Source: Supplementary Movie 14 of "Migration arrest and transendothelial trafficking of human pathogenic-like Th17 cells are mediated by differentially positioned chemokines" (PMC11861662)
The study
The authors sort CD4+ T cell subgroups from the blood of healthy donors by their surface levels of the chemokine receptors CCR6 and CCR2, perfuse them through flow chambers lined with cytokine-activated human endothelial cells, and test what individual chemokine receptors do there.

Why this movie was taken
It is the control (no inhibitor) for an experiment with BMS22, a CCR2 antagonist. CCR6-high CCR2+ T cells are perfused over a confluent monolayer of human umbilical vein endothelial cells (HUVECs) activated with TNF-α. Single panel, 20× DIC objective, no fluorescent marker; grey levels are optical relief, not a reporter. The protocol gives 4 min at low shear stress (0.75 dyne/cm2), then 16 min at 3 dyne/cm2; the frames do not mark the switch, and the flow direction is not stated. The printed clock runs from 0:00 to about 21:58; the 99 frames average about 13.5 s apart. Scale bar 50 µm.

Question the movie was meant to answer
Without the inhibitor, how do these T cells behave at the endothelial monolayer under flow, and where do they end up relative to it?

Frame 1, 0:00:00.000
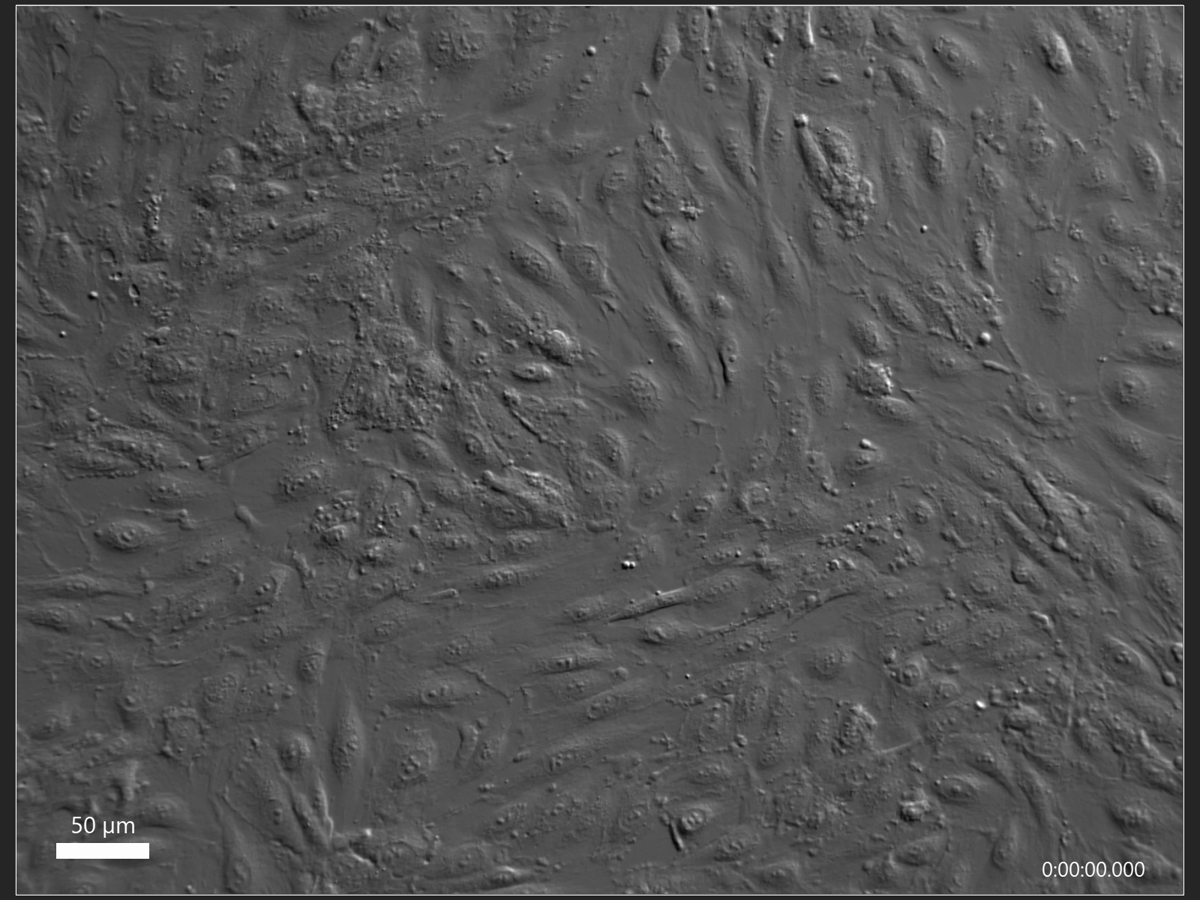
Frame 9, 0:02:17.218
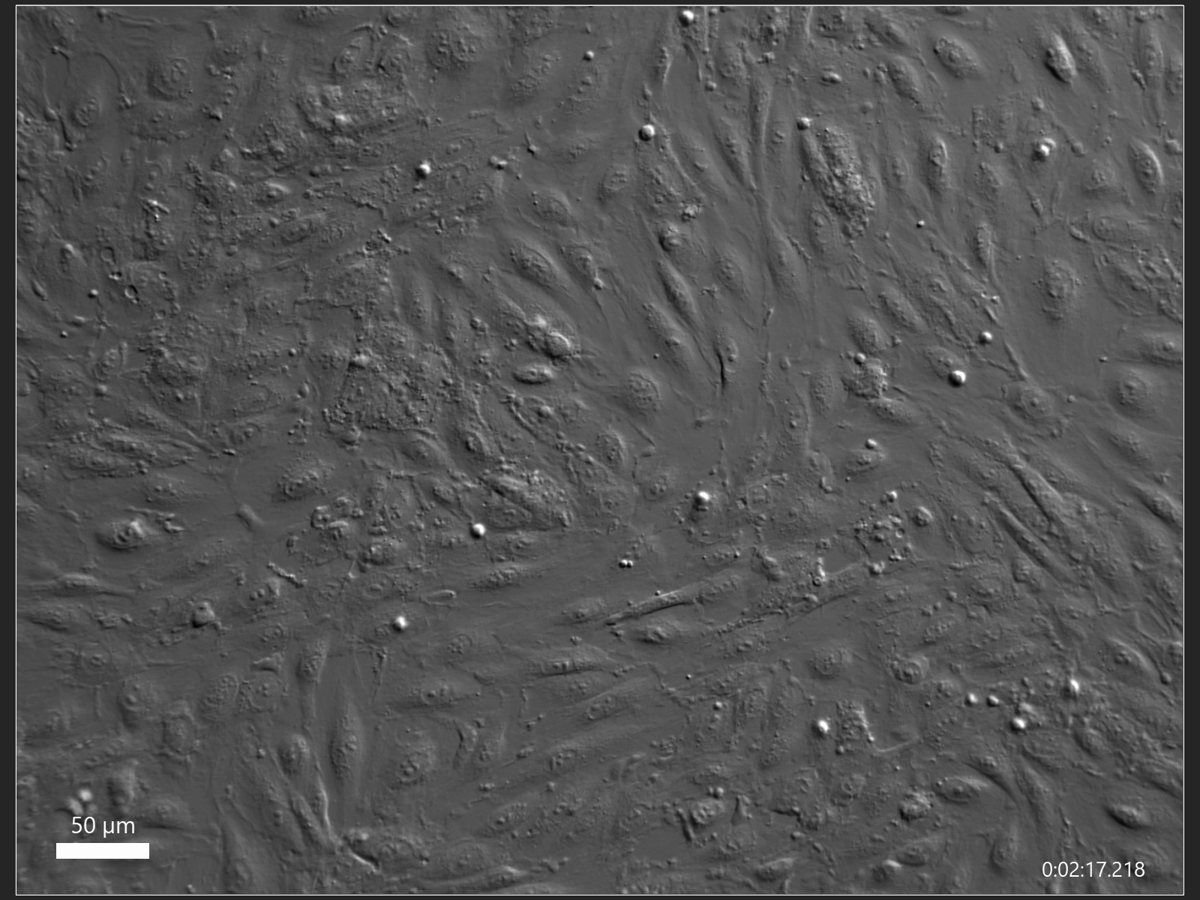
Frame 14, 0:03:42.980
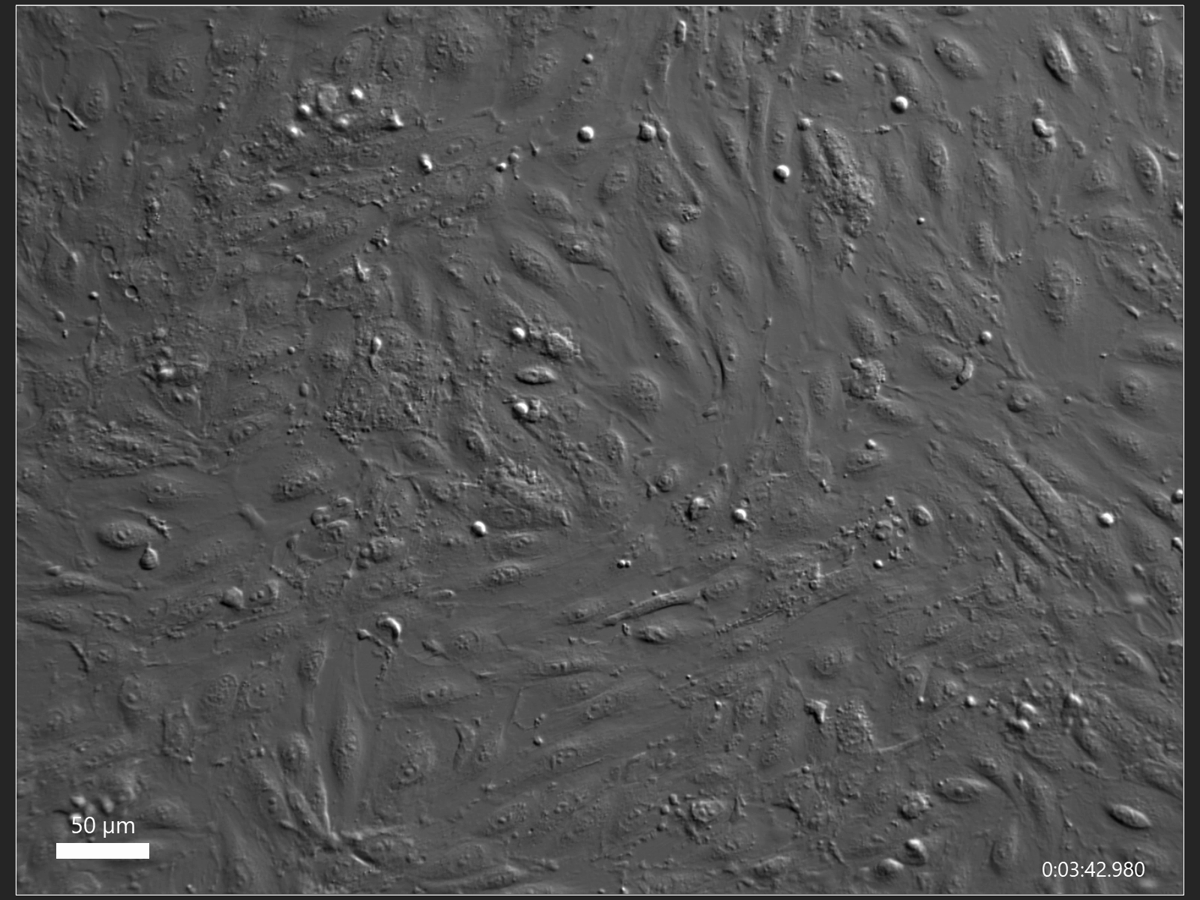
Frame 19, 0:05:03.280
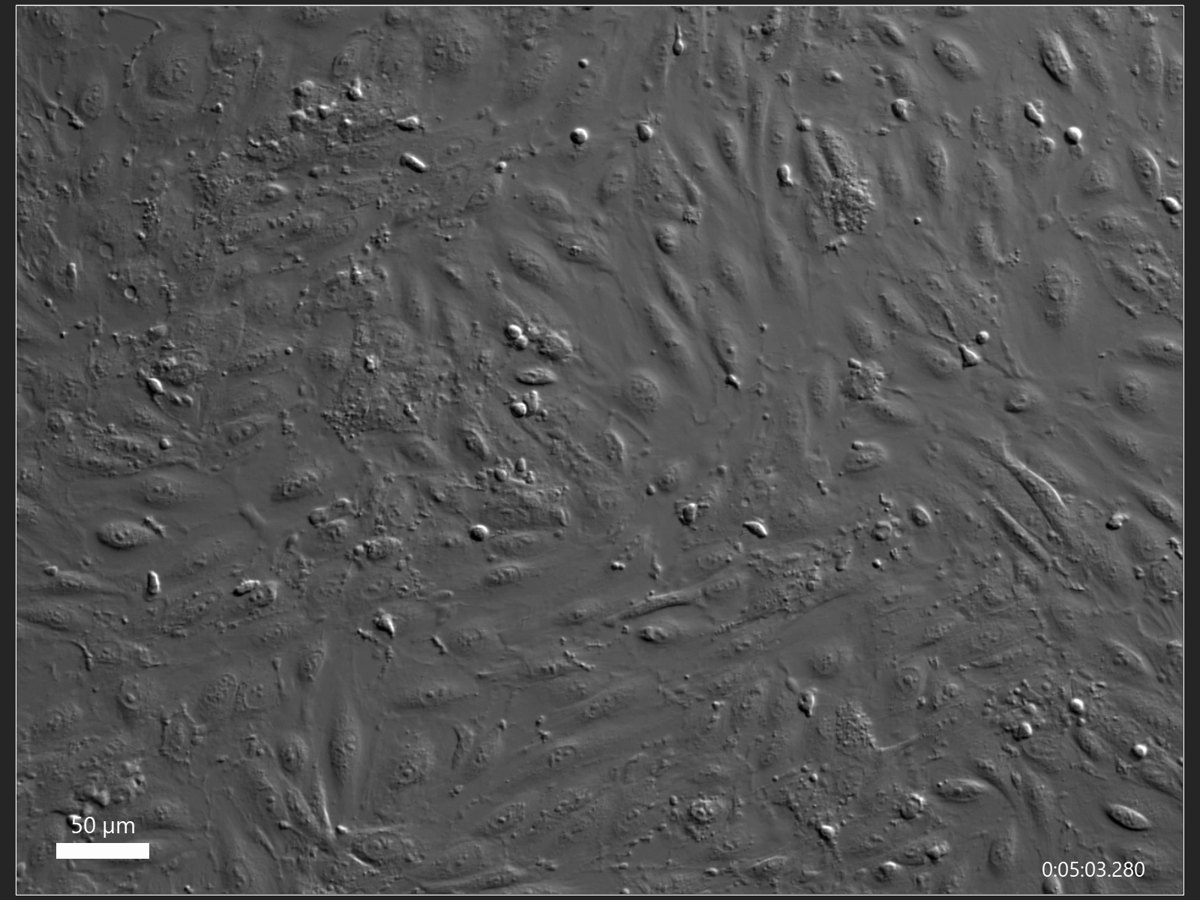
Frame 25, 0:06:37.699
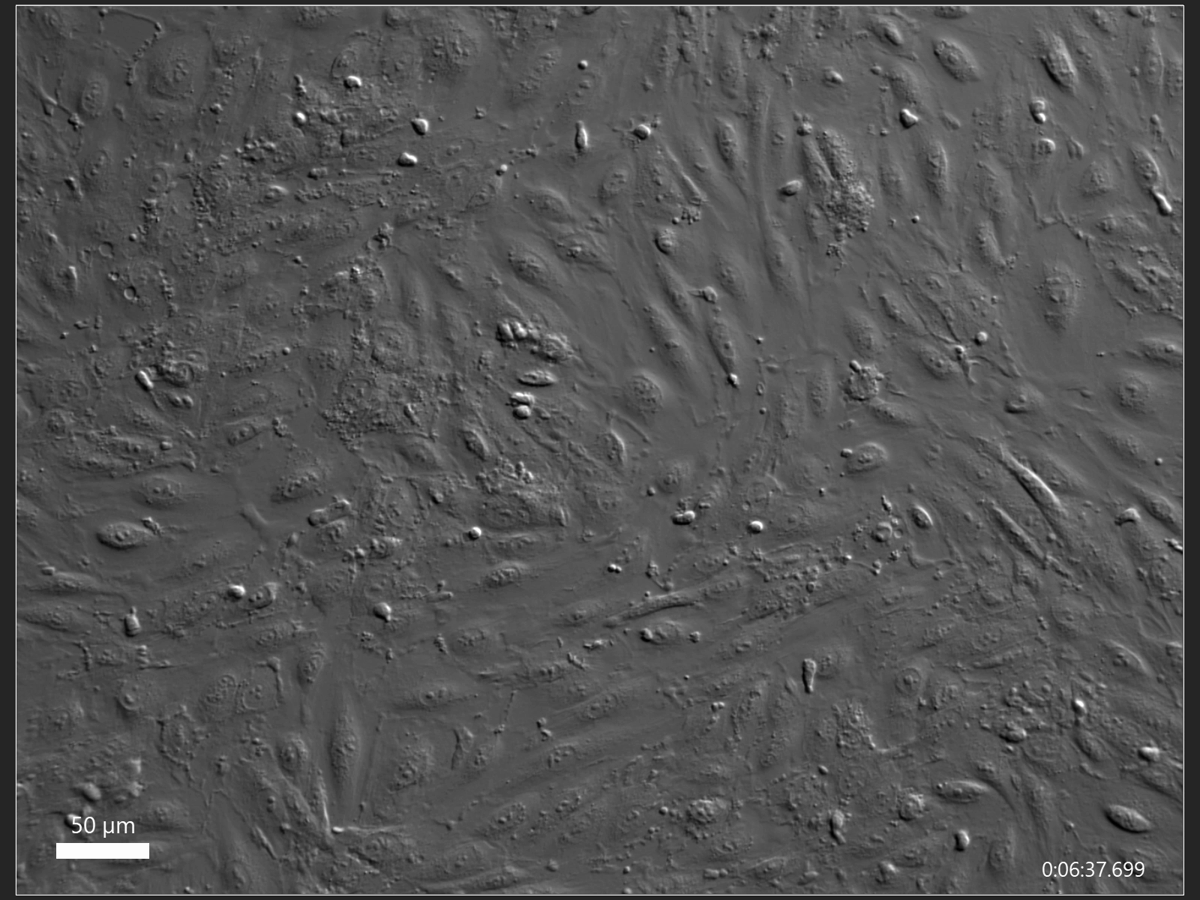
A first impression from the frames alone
A pre-existing endothelial slit disappears as a T cell lodges at it, and this becomes the first candidate crossing site. The dark slit persists from 0:00 to about 3:43. At 4:00 a low jagged body sits at its lower end. By 4:31 the slit is no longer distinct and a bright wedge-shaped T cell occupies the spot, the cell later seen losing its raised body. The notes treated the slit and the wedge cell separately. Inference: the T cell may have used a ready-made weak junction and plugged it, or endothelial tension changed and closed it. In other work, leukocytes favour pre-existing gaps or low-density junctions, and endothelium seals around them. The closure also falls close to the nominal shear increase, so flow is a serious alternative.

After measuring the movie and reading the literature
A stretched endothelial cell appears to recoil
The dark "slit" is best read as the shaded edge of one stretched endothelial cell whose nucleus sprang back about 7 micrometres around minute four, leaving at its tip a bright knob that may be its own retracted tail and not a T cell plugging a gap.

The limits come first. This is one event in one cell, filmed without any label and at 16-17 s per frame. What detached, what the bright wedge is, and why it happened cannot be tested here.

The first reader saw a dark slit close as a T cell lodged in it. The line and the new body are real, but the reading does not hold well. The line is dark on one side only in 8 of 8 frames measured, whereas a raised T cell is dark left and bright right. It is best read as the steep flank of the cell, not a two-edged opening. At 4:31 it is still about as deep as before. It does fade later: a stricter count falls from 67 to 35 dark pixels between frames 14 and 25, but it had been shrinking since frame 1. Frame 16 is out of focus.

The abrupt change is in the endothelial cell. Its nucleolus makes steps of at most 0.24 µm for 13 intervals, then jumps 1.46 and 1.49 µm and slows along a curve of 7.9 µm and 90 s. In the first interval 0 of 7 usable control spots moved more than 0.28 µm; an eighth, already moving, moved 0.73 µm. A jagged body appears at the tip in frame 15, moves up and compacts into the wedge. Release of a stretched tail is the inference that fits best.

Several measurements count against a tidy story. Nine of 12 patches flagged as moving over frames 14-22 lie elsewhere, so the cell is not the only thing moving then. The fitted onset lies at its bound, leaving timing within 3:43-4:00 open. The wedge becomes as bright as a T cell and stays active, although its bright area is half that of two round T cells and none was sampled arriving.

Shear is a less likely trigger, not an excluded one. Recoil is under way in frame 15, which still shows streaks of passing cells; interval and focus change only afterwards. Streak counts are imperfect, with 4 again in frame 22.

Three other movies gave no clear repeat, but the search was too weak to show absence. Fig. 4, the text passages and the review file describe no such event. Abrupt tail retraction is known in fibroblasts, and gap formation in TNF-treated HUVECs is known too. What remains is an ordinary recoil and a caution: this bright body should not be counted as an arrested T cell, because its arrival was not seen.

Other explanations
1. T cell plugged a ready-made gap (first reader): about 6%. Against: one-sided profile (8 of 8 frames), line still deep after the body arrives, no round precursor sampled, nuclear recoil unexplained. For: the line does fade afterwards.
2. Recoil is real but the wedge is, or contains, a T cell that landed or was already flattened there: about 30%. For: brightness, long-lived shape change. Against: jagged low-relief start; half the bright area of a round T cell. The free T cell of frame 15 was about 54 px (29 µm) away and gone in frame 16; flow streaks are horizontal. A T cell arriving between frames cannot be excluded.
3. The shear step triggered it: about 12%. Against: recoil and body are present in frame 15, which still shows streaks of passing cells; frame interval and focus change only between 15 and 16; 0 of 7 controls jumped. For: within 17 s of the nominal 4:00 step, other patches also moved across frames 14-22, and streak counts are not a clean marker (6 in frame 15; 5 in frame 16, probably leakage from differencing; 0, 0, 1, 1, 1, 4, 0 in frames 17-23).
4. Drift or focus artefact: under 3% for the recoil (drift at onset about 0.1 px); defocus does add to the apparent vanishing at frame 16.
5. A T cell pulled on or released the tail: about 6%; T cells lie about 60 µm below; untested.
Rivals 2, 3 and 5 can coexist with the main reading.

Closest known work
Nearest: PMC10881163 (opened) states that fibroblasts show irregular, abrupt retractions of a narrow trailing edge, often apparently passive through release of adhesions. Same kind of event; differs in cell type and freely migrating cells. Left as new: only one unlabelled instance in a TNF-activated HUVEC layer under flow, with its recoil timed.
PMC12454053 (opened): TNF-α-treated HUVECs change shape and cycle gaps and lamellipodia, needed for neutrophil TEM. Covers the gap idea; uses neutrophils and VE-cadherin labels.
PMC8437435 (opened): junctional ruffles present before neutrophils arrive mark exit sites; intact junctions and protrusions, not slits or recoil.
PMC8039384 (search abstract only): leukocyte forces on endothelium; background.

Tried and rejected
Drift and focus as cause of the recoil. Loss of the dark line at 4:31, although a stricter threshold shows later fading. Other dark lines across the step: some persist, others come and go, so occupied and empty slits cannot be compared. Recoil detectors: a check unspecific, a check no output, a check recovers the known event but flags many others. A Movie 9 candidate was a slow shift. A Movie 15 thread that disappears over frames 16-22 is only a loose parallel. A lower-left junction complex in the main movie deforms slowly.

